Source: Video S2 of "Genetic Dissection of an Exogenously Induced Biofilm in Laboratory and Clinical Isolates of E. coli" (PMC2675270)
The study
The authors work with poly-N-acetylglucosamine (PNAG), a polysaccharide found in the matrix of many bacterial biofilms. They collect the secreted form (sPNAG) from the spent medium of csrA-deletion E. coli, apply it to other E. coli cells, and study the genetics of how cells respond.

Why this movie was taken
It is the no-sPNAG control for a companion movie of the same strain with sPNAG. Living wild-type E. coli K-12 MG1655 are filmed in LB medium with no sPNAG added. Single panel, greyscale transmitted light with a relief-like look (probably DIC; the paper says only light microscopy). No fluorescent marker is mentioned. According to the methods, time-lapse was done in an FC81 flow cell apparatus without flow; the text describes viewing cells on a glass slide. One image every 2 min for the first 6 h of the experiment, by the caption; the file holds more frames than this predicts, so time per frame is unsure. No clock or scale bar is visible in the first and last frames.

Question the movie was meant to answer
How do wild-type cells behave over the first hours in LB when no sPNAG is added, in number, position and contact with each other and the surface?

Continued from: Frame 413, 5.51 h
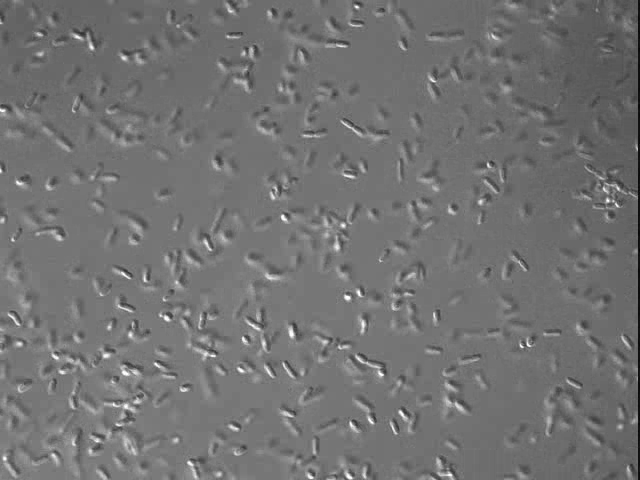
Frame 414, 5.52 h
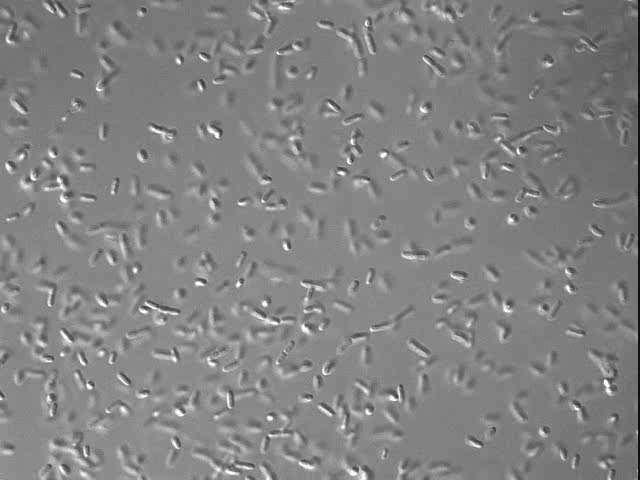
The wild-type population is again mostly singles, pairs and short chains, as the drifting edge gathering drops from view. The spiky edge cluster of 5.51 h is absent after a single abrupt replacement of all the cells. A smaller, partly blurred clump lies many cell lengths away along the same edge, but it lacks the radiating rods, so calling it the drifted remnant would be a guess. Drift, break-up or loss of focus could each explain the absence. Image brightness also changes, so a moved field is possible. Either way, the cluster had not become firmly anchored here.

Several sharp rods lie end to end in twos and threes, some bent at the junctions, and a few are waisted. They are probably sisters whose septa have formed but whose poles have not yet parted, so division seems to continue. Numbers are roughly 400, with no growth resolvable over this step.

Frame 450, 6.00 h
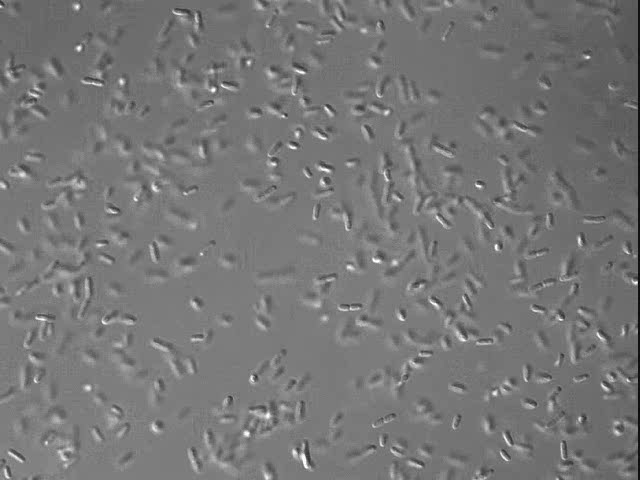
The wild-type cells form loose clumps again but end the interval mostly as singles, pairs and short chains. A dense, irregular clump at 5.76 h is gone from its site by 5.84 h, when two elongated, strand-like clumps of touching rods lie elsewhere. One of these has a near match in place at 5.92 h, beside a second strand and a radiating group. A clump of a dozen or so rods a few cell lengths from that radiating group at 5.97 h may be the same body drifting. By 6.00 h only a smaller, partly blurred cluster lies near the last strand's site, perhaps a remnant. The free cells turn over at every step.

Cohesion therefore recurs but stays reversible, probably through weak contacts such as antigen 43 or fimbriae, although drift or focus could hide clumps that survive. Waisted pairs suggest division continues, yet numbers remain around 390, six to seven times the start. Without added sPNAG, this population multiplies in view without building a stable, surface-anchored community.

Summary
Wild-type *E. coli* in still LB appear to grow, divide and mostly separate, and their positions reflect a balance between movement (swimming, settling, drift) and weak adhesion. CsrA normally represses pga in K-12 (PMC8151843), so little native PNAG is expected. At 0.00 h about sixty short, mostly single rods were in view. Numbers rose to roughly 160 by 1.34 h, 325–350 by 2.47–2.67 h and 420 by 3.4 h: about one doubling per hour at first, then slower. They dipped to about 350–370 near 4–4.7 h and ended near 390. Longer and waisted rods support growth and division, although arrivals may add to the count. Free cells turned over in every new image.

Until about 2.6 h, clusters were brief. One loose gathering then held nearly one site from 2.61 to 5.14 h, enlarging from several rods to perhaps ten to fifteen and changing shape while its neighbours were replaced; it was absent by 5.22 h. Other clumps drifted or vanished, including an edge cluster last seen at 5.51 h. At 6.00 h singles, pairs, short chains and loose groups remained. Antigen 43, the one surface factor known to clump growing non-pathogenic *E. coli* (PMC5056481), could supply such weak cohesion, but the movie cannot identify the adhesin.

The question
The movie answers partly. Without added sPNAG, cells in view increase about sevenfold by 3.4 h (compare 0.00, 1.34 and 2.67 h), then show no further lasting rise, and stay mostly separate and mobile. Contacts become commoner and one gathering lasts from 2.61 to 5.14 h (4.70 h shows it), but none becomes a stable, surface-anchored community by 6.00 h. In the companion sPNAG movie, by contrast, many cells stay in place from image to image and collect into stuck chains and small clusters. A moved slide is unlikely to explain the turnover here, because no common displacement links successive images and one site stays put.

Three limits remain. The file holds only 85 distinct images, so at the stated 2 min apart it would span about 2.8 h rather than 6 h, and all rates depend on this. Depth is mixed and no rod could be tracked. And the file deposited for the UV-killed, sPNAG-treated cells is identical to this one, so one is mislabelled; rising numbers with longer, waisted rods fit living cells better, but do not prove the label.

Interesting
1. Rods lengthen and then shorten: the longest tenth of sharp, separate rods is about 1.4 times longer at 4.4–4.7 h than at the start, and about 1.2 times by 6.00 h. Cells leaving stationary phase may enlarge in rich medium and shrink again as growth slows, although tilt affects apparent length. Confidence is moderate. Measure length in flat, in-focus cells alongside optical density, and compare inocula from exponential and stationary cultures.

2. The gathering at 2.61–5.14 h kept its site while its outline and neighbours changed. A tethered core may exchange cells, then detach or disperse. I am confident that the site recurred, but unsure of exchange or mechanism. Track a mixture of two fluorescently labelled populations in three dimensions, and compare *flu* (antigen 43), *fimA* and *pgaC* deletions.

3. Numbers in view stop rising after about 3.4 h, and first dip, although waisted pairs still appear. Daughters may leave for the liquid, growth may slow, or overlap may hide cells. Confidence in the plateau is moderate, and in its cause low. Count surface and suspended cells in parallel, and repeat with non-motile *fliC* or *motA* mutants.

